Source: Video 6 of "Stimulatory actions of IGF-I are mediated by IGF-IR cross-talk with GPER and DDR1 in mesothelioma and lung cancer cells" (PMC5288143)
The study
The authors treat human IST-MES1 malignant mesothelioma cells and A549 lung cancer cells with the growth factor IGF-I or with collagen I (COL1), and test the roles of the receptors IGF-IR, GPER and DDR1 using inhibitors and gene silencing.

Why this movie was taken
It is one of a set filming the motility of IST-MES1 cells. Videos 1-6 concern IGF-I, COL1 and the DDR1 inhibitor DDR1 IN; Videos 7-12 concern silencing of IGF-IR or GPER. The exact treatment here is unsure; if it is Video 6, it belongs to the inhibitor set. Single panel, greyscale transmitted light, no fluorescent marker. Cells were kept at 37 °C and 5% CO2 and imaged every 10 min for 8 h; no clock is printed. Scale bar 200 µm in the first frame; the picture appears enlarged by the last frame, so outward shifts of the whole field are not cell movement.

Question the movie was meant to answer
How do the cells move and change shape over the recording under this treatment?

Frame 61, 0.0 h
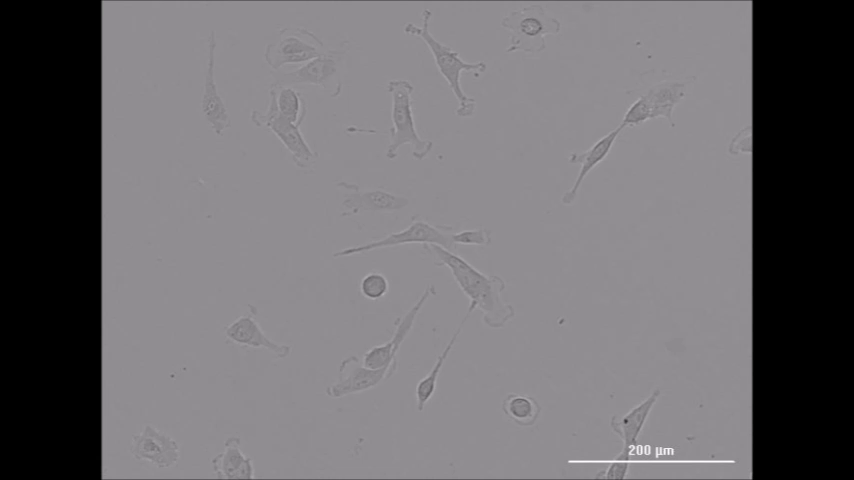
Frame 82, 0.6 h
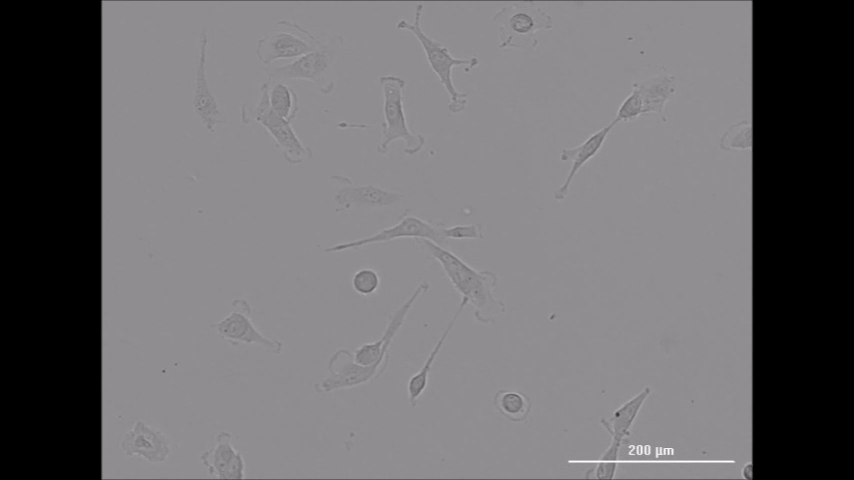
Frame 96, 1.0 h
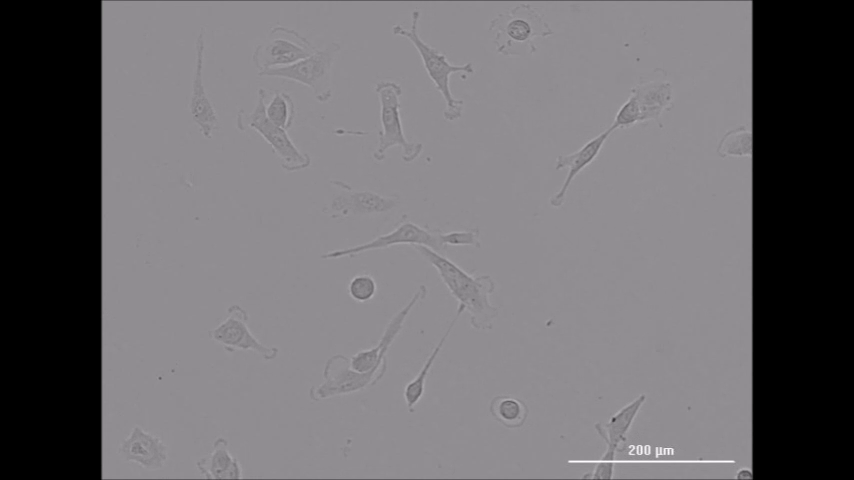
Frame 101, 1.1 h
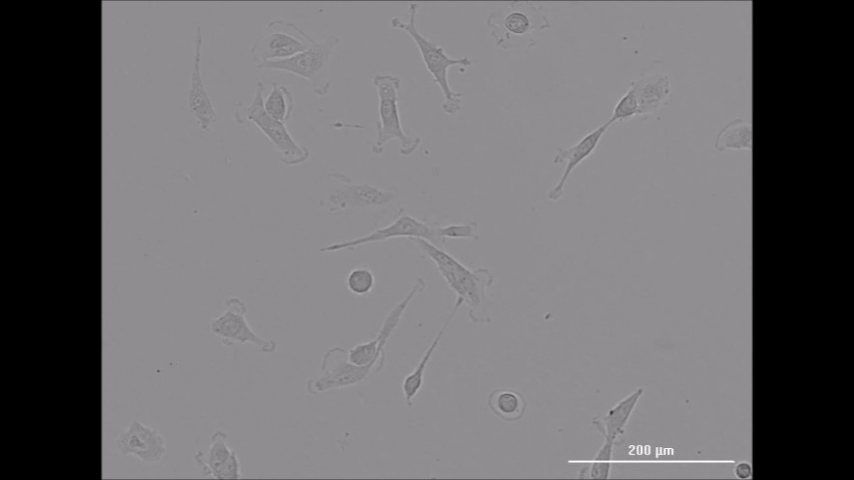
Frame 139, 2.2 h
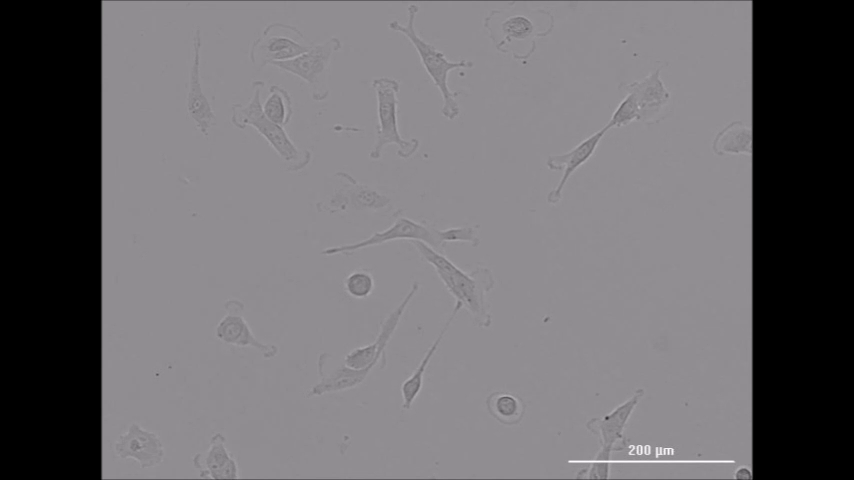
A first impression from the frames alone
A thin tether holds for 8 h, and the tethered cell is hauled toward its contact without a lamellipodium. Seen: the process stays thin and straight, with a thicker stub where it meets the large cell. The free end retracts almost 20 µm around 3.7-4.4 h, and the body creeps toward the contact through to the end with no broad front. Inference: the contact is a load-bearing anchor, and movement comes from cable shortening rather than lamellar crawling. The stub raises the possibility that both cells contribute to the link, as in a tunnelling nanotube or a late bridge between sister cells. Established: tunnelling nanotubes have been reported in mesothelioma cells. Motion of this kind might be less dependent on IGF-I-driven protrusion.

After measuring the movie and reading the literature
Tethered cell slides inward after losing rear grip
One cancer cell joined to a neighbour by a thin straight thread sat still for about four hours, then drew in its far end by about 20 micrometres and slid slowly about 16 micrometres toward its neighbour, with no broad leading edge visible at this resolution.

The tests that would settle cause (cutting the tether, blocking myosin, resolving the contact) cannot be run on this film. What follows rests on one cell, 1 of 1 followed.

Under IGF-I plus DDR1 inhibitor (title card), a slender mesothelioma cell hangs on a straight process roughly 100 um long that meets the flank of a larger cell. The film first needed repair: frames 279-318 are an enlarged replay of 236-275, 8 of 8 pictures matching at r 0.97-0.98. The remaining 49 pictures make 8 h at 10 min. After registration the error is 1-3 um.

On this clock the body does not move for about four hours. The free end then retracts 22 um between 3.7 and 5.0 h (17 um from its early mean), and from then on the body moves toward the contact, reaching 3.9 um/h over 5-8 h, net about 16 um. The first reader's continuous creep is therefore wrong, but the retraction and late advance are real. No broad lamella is visible, though a small one would be missed and no quantitative test was made.

In the last two hours the contact end swings about 6 um sideways. The thin part turns with it as a line, from 1 to 6 degrees, within 0.5 um. That fits a taut process not firmly stuck along its thin part. The tapered part turns less and could be attached. Force was not measured.

Two measurements cut against simple tail recoil. About 5 um of the advance accompanies the retraction; about 11 um follows while the tail end stays put. The contact itself moves 7 um toward the cell, half of it before release. I therefore favour, at about 60%, rear release followed by slow shortening of the cell's own leading process. Shortening of the thin cable, or a hidden protrusion or neighbour reshaping, remain possible. That release causes the advance is an inference from one coincidence.

Loosely similar events were seen in 2 of 5 other movies, by eye: a vehicle cell in Movie 1, which did have protrusions, and a reeling process in Movie 4. Movie 2 shows long processes that do not reel in. None matches every feature. The vehicle event argues against a treatment effect, but does not exclude one.

The passages read and Figure 9 do not report this. The kind is known: tethered 4T1 cells return as their tethers shorten, often with a lamellipodium near the tether, and mesothelioma nanotubes can last for hours. What is left is a single mesothelioma example without a visible lamellipodium. No marker identifies the link as nanotube or sister bridge.

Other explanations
(a) The thin cable itself shortens and hauls the cell, about 15%. For: body-junction distance falls 24 um, mostly after release. Against: by eye the kymograph texture moves more near the body than along the thin part; automatic tracking failed to decide. 
(b) A small hidden protrusion at the contact, or reshaping of the large cell, drives the approach, about 20%. For: junction moves 7 um, half before release; 4T1 returns are often guided by a new lamellipodium near the tether. Against: none is visible, but resolution is 1.2 um/px. 
(c) Drift or editing artefact, about 5%. Drift is 1-3 um against 16-22 um; the replay was removed. 
Identity of the link is a separate, open question: it broadens into a long taper, unlike a sub-micron nanotube, and no division is seen, but without markers neither nanotube nor old sister bridge is excluded.

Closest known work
Nearest: PMC5862898 (opened). Same: sparse carcinoma cells joined by thin one-sided tethers that lengthen, shorten and restrain departure, with tethered cells returning. Differs: mouse mammary 4T1 cells, E-cadherin shown at the anchor, return often guided by a lamellipodium near the tether. Left as new: one human mesothelioma cell whose return begins with rear release and shows no visible lamellipodium. 
PMC3302868 (opened): non-adherent mesothelioma nanotubes lasting up to 7-10 h; hauling of a cell not found in the passages read. 
PMC9030013 (opened): mesothelioma nanotubes stretch, break and retract like elastic; mean 17 um on flat substrate, against roughly 100 um here. 
PMC5863766 (opened): rear retraction by myosin II can start migration before front protrusion, in Dictyostelium facing a repellent. 
PMC4215694: not opened (abstract).

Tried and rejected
Automatic texture tracking jumped by many um after 4.3 h and is not used. The stub detector fails after 7.3 h and the junction detector has two outliers near 4.7-5 h. The first replay test failed on a library argument and was redone. The width profile is not a valid lamella test: no positive control. Distinct-picture detection failed in Movie 1 (4 found), so it is given by frame only. Searches for sister-cell reunion, nanotube towing and nanotube attraction returned nothing close. My first draft contained a string of seven displacement values that were not measurements; it has been removed and the six measured values given. The draft also credited the whole advance to tail release, which the later tail positions do not support.

